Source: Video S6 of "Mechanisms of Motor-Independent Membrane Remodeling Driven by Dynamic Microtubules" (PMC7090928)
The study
The authors mix purified components, without cells, to test whether and how dynamic microtubules act on membranes. Giant unilamellar vesicles (GUVs, artificial lipid spheres) are combined with microtubules that grow and shorten from stabilised seeds fixed to the glass, the microtubule end-binding protein EB3, and usually His-GFP-MTLS, a protein that attaches to the vesicle lipid and can bind EB3 and microtubules.

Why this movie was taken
To follow vesicles in contact with microtubules over time. Two panels, left and right, each show a GUV with microtubules under and around it; how the panels differ, if at all, is not stated. Red is both the vesicle membrane (lipid dye Rh-PE) and mCherry-EB3, so the two share a colour. Cyan is SiR-tubulin, marking microtubules. His-GFP-MTLS is not displayed, and the protein concentrations for this movie are not given. TIRF microscopy, channels taken one after another; the printed clock runs from 0 to 252 s. Scale bar 3 µm.

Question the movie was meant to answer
What, if anything, happens to the vesicle outline where microtubules meet it, and how does this relate to what the microtubule ends do?

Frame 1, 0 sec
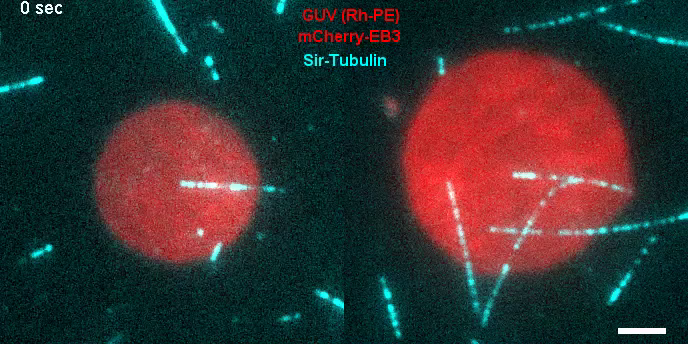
This is a minimal cell-free system for asking whether microtubules can reshape membrane without motors. Tubulin adds to stabilised seeds on the glass, and each microtubule alternates between growth and shortening. EB3 is known to favour the GTP-like lattice near growing ends, while lipid-attached MTLS, if included here, could bind EB3 or the lattice and so couple the bilayer to the microtubule. A growing tip could then draw out membrane as new binding sites form, a shortening end could drag it back, or membrane could spread along the shaft. Bending and tension oppose any such deformation.

At the start, both vesicles rest on the glass with nearly circular contact areas, about 10 µm wide at left and 14 µm at right, so tension still dominates their shape. Microtubules already run beneath both. One at left and several at right cross the rim with no membrane tube along their outer parts, so crossing alone has had little effect; at right the rim is only slightly angular, by about 0.2 µm, at two contacts, one with a steep lower microtubule and one with a short microtubule abutting the upper-left rim. The clear exception is also at right, where one microtubule's far end coincides with a corner standing about 0.6 µm outside the circle, possibly an early pull or push by that tip. A single frame cannot show whether this end is growing, and EB3 there cannot be separated from membrane dye sharing its channel.

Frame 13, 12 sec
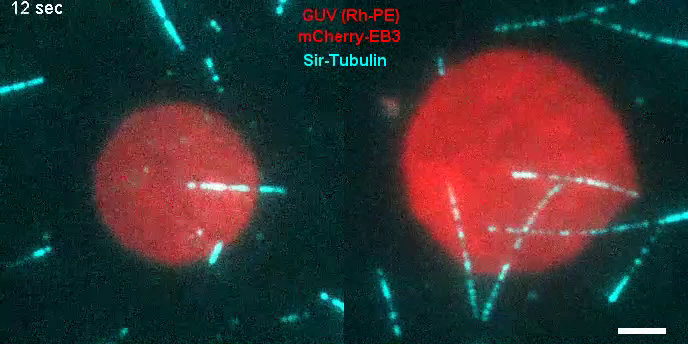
The clearest change is that the corner on the right vesicle now moves outward with the microtubule tip inside it, by about 0.4 µm in 12 s (roughly 2 µm/min), while the bright, probably seed-containing inner segment stays put. This supports the earlier suspicion of an early deformation and suggests that the microtubule is lengthening rather than sliding. The speed fits tubulin addition, as does the free microtubule above this vesicle, which extends about 0.7 µm. Tip-bound EB3 linked to lipid-attached MTLS could pull the membrane forward. Direct pushing, or membrane adhering along the new lattice, would look the same so far.

Lower on the same vesicle, the slight angle where the steep microtubule crosses the rim is unchanged from the start, so if membrane adheres along that shaft the contact was already settled; no tube forms. The left vesicle stays round although a microtubule end lies beyond its rim, so crossing alone still does not deform it.

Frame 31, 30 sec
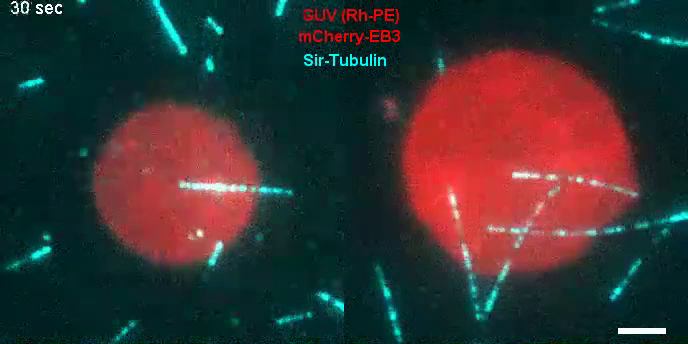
The pulled corner on the right vesicle has stopped advancing but has not relaxed. Its microtubule tip stays at the apex through the 18 s, so the contact is holding the membrane against tension. The tip may be paused under the membrane load, though microtubules also pause on their own. This weakens the idea of steady tip-driven extension, and no tube has formed.

The solution still supports growth. The microtubule crossing the left vesicle's rim lengthens outward by about 0.5 µm (roughly 1.6 µm/min), yet the rim stays round. Growth beyond an edge is therefore not enough to draw membrane out here; the tip may need to engage the bilayer.

Away from the vesicles, dynamic instability is evident. The free microtubule that was growing above the right vesicle loses about 6 µm by 24 s (near 30 µm/min), after a probable catastrophe, meaning loss of its stabilising GTP-like cap. Another, beyond the left vesicle, shortens abruptly between 24 and 27 s to a bright remnant, probably its seed.

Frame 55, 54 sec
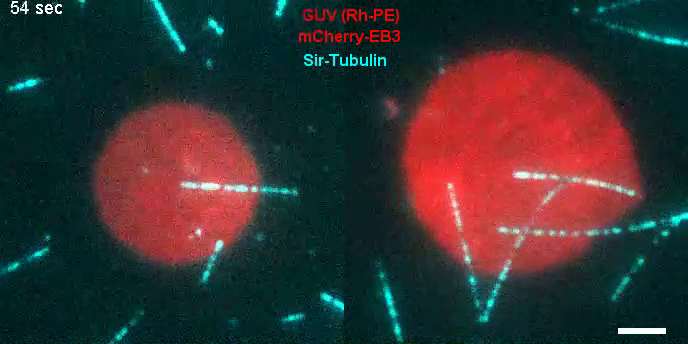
The membrane corner on the right vesicle resumes its advance, so the earlier stop was a pause. Its apex moves outward by about 0.25 µm in 24 s, about 0.1 µm of it near 39 s and the rest in a step at about 51 s. The rim on either side is straighter, as expected when tension draws membrane taut toward one held point. The microtubule still leads into the apex, but its outermost tubulin signal becomes faint, so growth of this tip cannot be measured well. The slow, stepwise advance (near 0.6 µm/min) fits intermittent tubulin addition under load, whether EB3-MTLS pulls the bilayer or the tip pushes it. No tube forms.

At the left vesicle's lower rim, another microtubule grows outward from its bright, probable seed by about 1.2 µm (near 3 µm/min), while the membrane stays round. This again argues that growth alone does not deform the bilayer. A free microtubule also lengthens by about 0.7 µm, and another shortens abruptly by about 0.8 µm between 33 and 36 s, so dynamic instability continues.

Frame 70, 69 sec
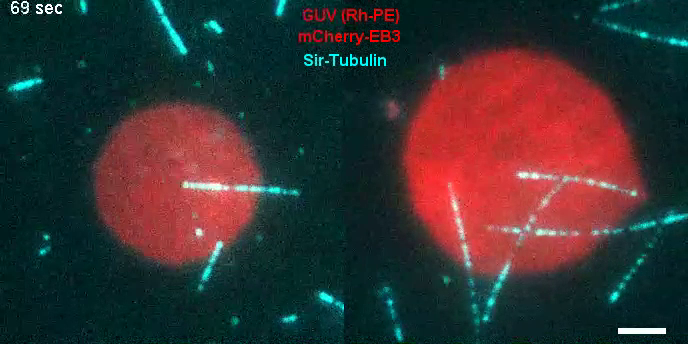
The pulled corner on the right vesicle advances again by about 0.3 µm, mostly after 60 s (near 1.2 µm/min over the interval), so the slow extension under load continues. The membrane outruns the bright tubulin, which stays nearly fixed, and only faint tubulin reaches the apex. Membrane cannot easily extend against tension unsupported, so a dim, newly assembled tip probably lies inside it. The rim remains taut on both sides without forming a tube.

Beneath the same vesicle, the inner end of the lower crossing microtubule grows by about 0.7 µm, away from the rim, with no visible change in the outline. At the left vesicle's lower rim, the outward microtubule adds about 0.4-0.5 µm and the membrane again ignores it, suggesting that tip engagement is selective.

Beyond the left vesicle, a free microtubule loses at least 3 µm between 57 and 63 s, leaving small remnants, while the held corner persists. No membrane-engaged tip has visibly shortened, so membrane retraction by depolymerisation remains untested.

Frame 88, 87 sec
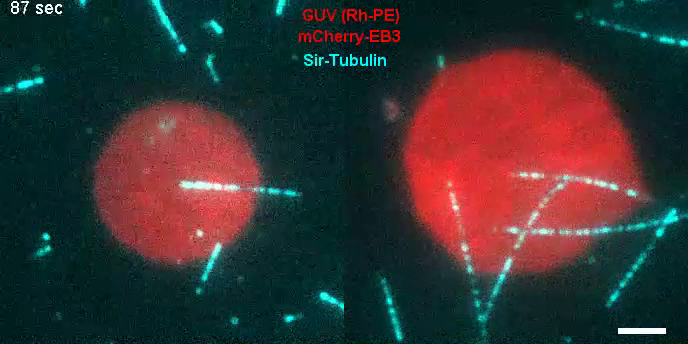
The held corner on the right vesicle is now nearly stationary, and its microtubule catches up and visibly fills it. By 72 s tubulin signal spans the gap behind the apex, extending by roughly 0.5 µm, and by 84-87 s it reaches slightly farther. The apex itself advances only 0.1-0.15 µm over 18 s (near 0.5 µm/min), all of it after 81 s, between taut flanks. This supports the suspected dim tip inside the corner, so the membrane was probably never far ahead of the polymer. The microtubule thus remains coupled to the bilayer, but EB3-MTLS linkage and direct pushing still cannot be separated, and no clear tube has formed.

At the left vesicle's lower rim, the outward microtubule appears to shorten by about 0.7 µm around 75-78 s, then regrows by 87 s, probably a brief shortening followed by rescue. The rim stays round throughout, consistent with this tip not being engaged. Above that vesicle, a small remnant regrows by about 0.7 µm, so free tubulin still supports growth.

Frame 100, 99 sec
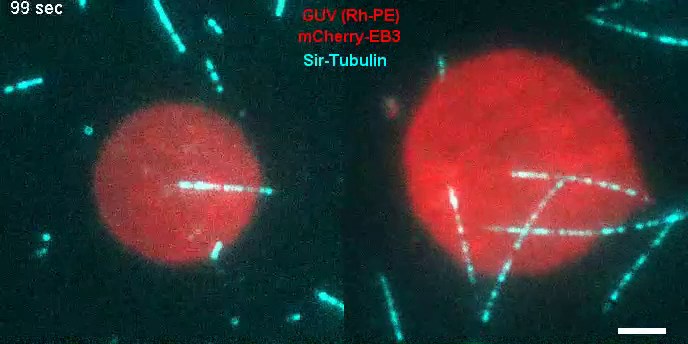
Dynamic instability now tests the left vesicle in the shortening direction, and its membrane does not follow. The microtubule growing outward from the lower rim depolymerises from about 90 s, losing roughly 2 µm by 99 s (near 15 µm/min) and leaving little more than its probable seed. The microtubule crossing the rim keeps its length until 96 s, then abruptly loses about 1.8 µm in 3 s, as expected after loss of a stabilising cap. The rim stays round in both cases, so these ends had no detectable mechanical hold on the bilayer, in line with its indifference to their growth.

At right, the steep lower microtubule also appears to lose its outer segment, ending just beyond the rim, without clear inward movement of the nearby angular membrane. The held corner barely advances, with faint tubulin still reaching its apex, so growth there has probably slowed or paused under load. That engaged tip has not shortened, so whether it could drag membrane back remains untested.

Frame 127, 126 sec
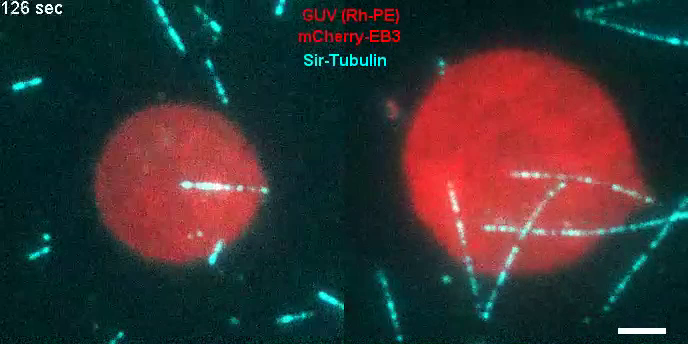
The left vesicle now begins to deform, and the microtubule responsible is the one its rim had ignored. That microtubule loses another 0.7 µm or so by 102 s, and shortening stops with its end at the rim. Regrowth is slow, about 0.5 µm by 126 s (near 1.2 µm/min), and from about 117 s the rim is drawn into a slight point around the tip. This qualifies the earlier view that this microtubule had no hold on the bilayer: coupling probably depends on where the tip meets the membrane. Before, its end lay beyond the rim; regrowing from the edge, it could engage the bilayer through EB3-MTLS or push it from beneath. Whether the membrane contact itself favoured the rescue is a guess.

At right, clearer tubulin fills the held corner to its apex, which advances only slightly. The steep lower microtubule regrows by about 0.7 µm past the rim without an obvious new protrusion, so growth alone still does not guarantee deformation.

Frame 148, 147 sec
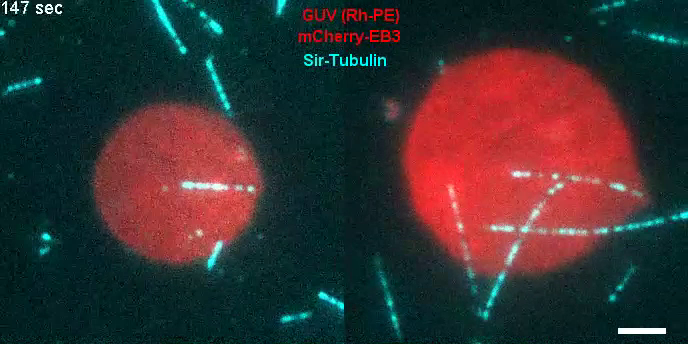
Both membrane-engaged microtubules now shorten, giving the first view of how a held bilayer behaves when its support withdraws. At left, the tip holds the rim in a point until about 138 s, then loses roughly 0.8 µm by 144-147 s, and the rim largely rounds up again. The deformation therefore depended on the polymer and was reversible.

At right, the corner is still held at 144 s although tubulin by then extends about 1 µm beyond the membrane, probably a dim or fast-growing tip that has slipped past it. That outer part is gone by 147 s, a rapid loss typical of catastrophe, and the remaining clear tubulin ends about 0.3 µm behind the apex, which has moved inward by about 0.3 µm and become blunter. Most of the corner remains, so a dim tip or contacts behind the tip must still support it.

Membrane tension alone could explain both retreats. Dragging by a shortening end remains possible, but neither rim is pulled inward past a rounded contour. Free microtubules also shorten by more than 3 µm after 138 s, so contact with the membrane is not required for catastrophe.

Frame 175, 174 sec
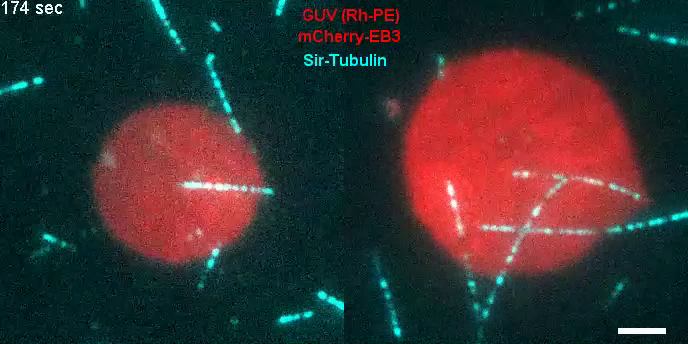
The left vesicle shows that the membrane needs a hold on the growing tip, not just a microtubule beneath it. The rescued microtubule regrows to the rim, and from about 159 to 168 s its tip sits in a renewed point, carrying the membrane out by roughly 0.4 µm. By 174 s the tip lies about 0.5 µm beyond a rim that has rounded up again. The tip has not shortened, so the membrane was released and tension alone retracted it. This refines my last note: polymer is necessary but not sufficient. Membrane also fails to stay along the shaft, so shaft adhesion is weak here. Loss of tip-bound EB3-MTLS links could explain the slip, but so could a pushing tip sliding underneath.

At right, tubulin refills the corner by 168 s, then its end withdraws about 0.5 µm by 174 s, while the apex barely moves; any relaxation may lag, or a dim tip may remain.

The left vesicle's lower microtubule regrows about 1.3 µm without deforming the rim, so engagement remains selective.

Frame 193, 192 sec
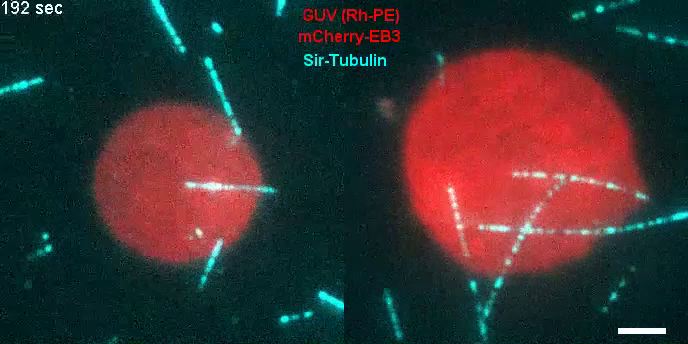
The right vesicle's corner now yields slightly and recovers in step with its microtubule, so its height follows the polymer inside it. After the tubulin end withdrew, the apex sinks by 0.1-0.2 µm at 177-180 s, then returns by 183-186 s as clear tubulin refills it, gaining roughly 0.4-0.5 µm by 186-192 s (about 2-3 µm/min). The relaxation is partial and lags by a few seconds, so a dim tip, or remaining links to the glass or lattice, probably kept most of the corner up; the left vesicle's unsupported point rounded up much more completely. The shift is small, close to what can be resolved. No tube has formed.

At left, the slipped tip stays beyond the rim and adds only about 0.2 µm without recapturing the membrane. The lower microtubule's inner end extends about 0.5 µm beneath the vesicle, again without deforming it.

Two free microtubules, one beside each vesicle, lose roughly 1.5-2 µm by 180 s (15-20 µm/min), so the corner persists amid ongoing catastrophes. Pulling and pushing remain unresolved.

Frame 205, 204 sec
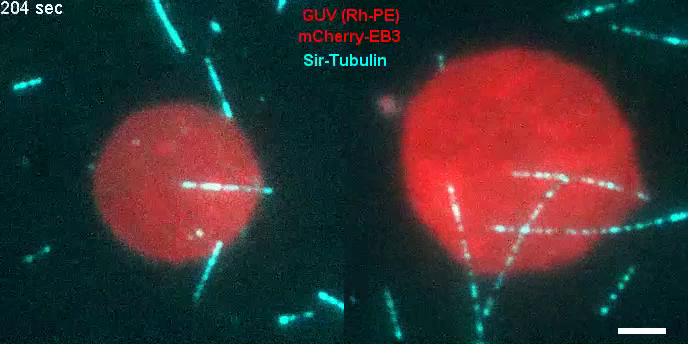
Shortening ends again fail to move the membrane, so depolymerisation alone does not drag the bilayer here. At the upper-left rim of the right vesicle, a microtubule loses the roughly 1 µm that lay beneath the membrane by 195 s. Lower in the same vesicle, the inner end of the long crossing microtubule withdraws about 0.9 µm between 195 and 201 s (near 9 µm/min). At the left vesicle, the microtubule reaching the upper rim retreats about 1 µm between 201 and 204 s. None leaves a clear dent. Probably these ends lack load-bearing links, though contacts too weak to overcome tension would look the same.

The right vesicle does change shape elsewhere. At 204 s its upper-left rim abruptly bulges out by about 0.3 µm beside a small lipid-bright particle lying just outside it, where no tubulin is visible. Membrane contact with the particle or the glass is a likely cause, so not every shape change here needs a microtubule.

The right corner remains held, with a tubulin tip still at its apex and no measurable advance. At left, the lower microtubule grows outward by about 0.7 µm and the slipped tip barely moves; the rim stays round beside both, consistent with selective engagement.

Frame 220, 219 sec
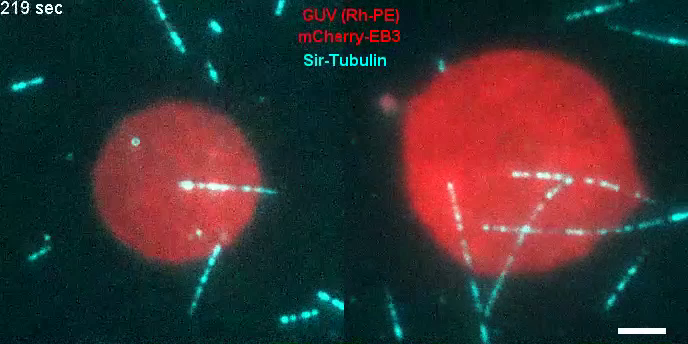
The right vesicle's microtubule grows past the held corner and the membrane does not follow. From 207 s tubulin reaches 0.5-0.6 µm beyond the rim, a gain of about 0.4 µm, and stays there through 219 s, while the apex keeps its place to within about 0.1 µm. Growth of an engaged tip is therefore not sufficient to advance the bilayer. The corner also does not collapse, unlike the left vesicle's point when its tip slipped out. Contacts behind the tip, to the lattice or the glass, probably hold it now; a tip lying outside this edge cannot be pushing the edge from within, although membrane above the TIRF layer would be missed. No tube has formed. The bulge beside the lipid-bright particle persists and grows only slightly.

At left, the microtubule that had reached the upper rim continues its catastrophe, losing about 2.3 µm in total, more than half of it between 210 and 213 s. The rim there stays round, again showing no drag by a shortening end. The lower microtubule grows outward by about 0.9 µm and the slipped tip by about 0.3 µm, neither recapturing membrane. Beneath the right vesicle, the long crossing microtubule's inner end regrows about 0.8 µm, mostly by 210 s, a rescue without visible deformation.

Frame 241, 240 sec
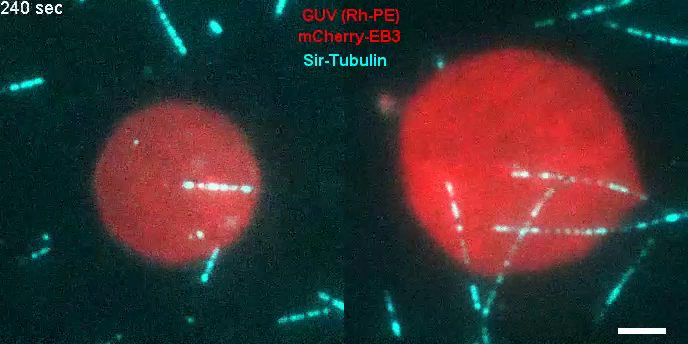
Both microtubules at the left vesicle's rim switch to rapid shortening, and the bilayer again fails to follow. The slipped tip grows about 0.6 µm further by 228-231 s, then loses roughly 2.2 µm by 240 s (near 15 µm/min), its end withdrawing through the rim to just inside it. The lower microtubule stays long until about 234 s, then loses about 2 µm. The rim stays round, so neither retreating end carried a detectable load. EB3 normally leaves a tip that has lost its GTP-like cap, which would remove one possible link.

At right, the tubulin that had run past the corner withdraws to the apex by about 225-228 s, and the corner neither advances nor retracts by more than about 0.1 µm. Losing polymer beyond the membrane therefore costs the corner nothing, while the part still inside it, or its contacts, continues to support it. Still no tube forms. Beneath this vesicle, the inner end of the long crossing microtubule loses about 0.7 µm by 225 s, and that of the steep one about 1.2 µm after 234 s, without denting the outline.

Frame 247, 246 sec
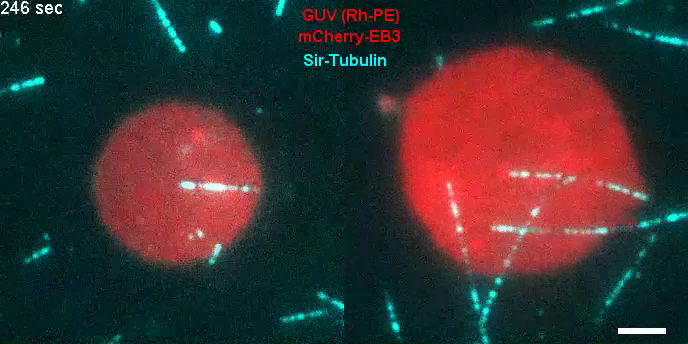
The left vesicle's two rim microtubules now diverge, showing that each end switches state independently. The one that had slipped past the membrane and then collapsed is rescued: faint new tubulin extends its end by about 0.4 µm by 243 s, bringing it back to the rim, where it stays through 246 s. Its earlier regrowth from the edge preceded a membrane point, but so far the outline here remains round. The tip may not yet have engaged the bilayer or may not be bearing load.

The lower microtubule continues its catastrophe, losing about 1 µm by 243 s (near 20 µm/min). It then nearly stops at a short remnant, probably its stabilised seed. The adjacent rim does not retract, again consistent with no load-bearing attachment to the shortening end.

At right, clear tubulin still reaches the apex of the held corner, which makes no measurable advance and forms no tube. The membrane therefore remains supported there, whether by EB3-MTLS links, by lattice or glass contacts, by direct pushing or by several of these.

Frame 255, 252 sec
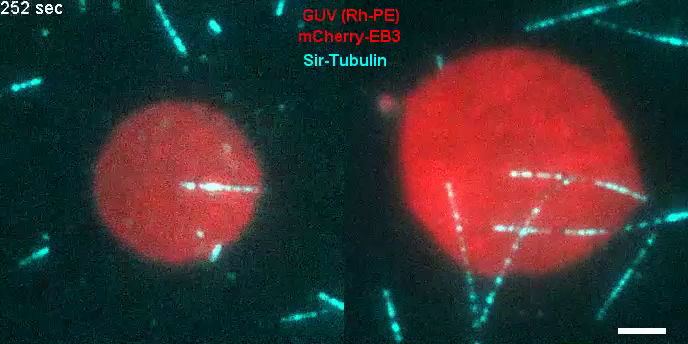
The left vesicle's rescued microtubule keeps rebuilding at the membrane edge. Tubulin now runs more continuously from its bright, probable seed to the rim, and the tip gains at most about 0.2 µm. From 249 s the rim at this tip lies about 0.1 µm farther out than at 246 s, perhaps the start of another point, but this is close to the measurement limit and the outline is still nearly round, so recapture is not shown. The lower microtubule remains a short, seed-like remnant.

At right, the corner stays sharp with tubulin to its apex and no measurable advance, so the membrane is still held, probably at a paused or slowly growing tip. Below this vesicle, a steep crossing microtubule loses at least 1 µm of its outer segment after 249 s without visibly moving the rim.

Free microtubules keep switching too: two above the right vesicle each lengthen about 0.5 µm, while one beyond the left vesicle shortens by at least 0.7 µm.

The movie ends with selective, partly reversible deformation at growing or held tips, no clear tube and no demonstrated drag by shortening ends; pulling and pushing remain unresolved.

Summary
Dynamic microtubules beneath two tense vesicles grew by tubulin addition and shortened after probable loss of their stabilising caps, testing whether their ends could move membrane without motors. On the right vesicle, one tip occupied a corner in the rim from the start. The corner advanced in steps, by nearly 1 µm by 99-126 s. It dropped about 0.3 µm at 147 s, when tubulin that had run past it was lost, and dipped slightly at 177-180 s while clear tubulin had withdrawn, recovering as it refilled. From 207 to 219 s the tip grew past the corner without carrying it. The corner remained at 252 s, 0.6-0.7 µm beyond its starting place.

The left vesicle stayed round while a microtubule grew well beyond its rim (69 s). That microtubule shortened from 96 s and regrew from the edge, and its tip then raised a small point (117-138 s). The point vanished when the tip shortened (144-147 s), re-formed (159-168 s), and rounded up by 174 s while the tip stayed ahead. Several later shortenings, including both left rim microtubules by 240 s, left the outlines unmoved. Membrane tension probably restored the shape when support failed.

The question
Partly answered. Microtubule tips can deform the vesicle outline: the right corner advances with its tip (mainly 0-99 s), and the left point forms twice during regrowth (117-126 and 159-168 s). The points are local, about a micrometre or less, and no clear tube forms. Most crossings do little, so deformation needs a tip that engages the membrane.

Relaxation at 144-147 s accompanies shortening, but tension alone could cause it, and release at 174 s occurs without shortening. No rim is dragged inward. One bulge, at 204 s on the right vesicle, forms beside a lipid-bright particle with no visible microtubule, so shape change alone does not prove microtubule action. In two of the study's other movies, irregular and so probably slacker vesicles do form long tubes, one of them following a shrinking end; tension may be what limits deformation here. Pulling through EB3-MTLS and direct pushing remain unresolved, because EB3 shares the membrane channel, MTLS is not displayed, and no control is identified.

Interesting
1. The left microtubule deformed the membrane only after regrowing from its edge, not while its end lay beyond it (69 s). Capture may depend on where a tip meets the bilayer. Moderately confident, since one microtubule did this twice. Cutting microtubules by laser at set distances from rims, with EB3 and MTLS imaged separately, would test it.

2. The microtubule in the right corner never collapsed fully in 252 s, while those at the left rim did so repeatedly. Membrane contact may limit shortening. Whether load slows growth is unclear: the corner averaged near 0.6 µm/min to 99 s, but the unengaged left end averaged only about 0.7 µm/min (0-96 s), and other free ends reached 2-3 µm/min. Low confidence: one tip, often dim. Varying tension by micropipette or osmolarity and measuring growth and catastrophe rates would test it.

3. The right corner stayed up even when its tip lay beyond it (144 and 207-219 s), whereas the left point collapsed once its tip had slipped out (174 s). Contacts behind the tip, to the lattice or to the glass, may hold the right corner. Low confidence, because membrane above the TIRF layer is not seen. Three-dimensional imaging with MTLS displayed, and stabilised microtubules with and without MTLS on better passivated glass, would separate these.

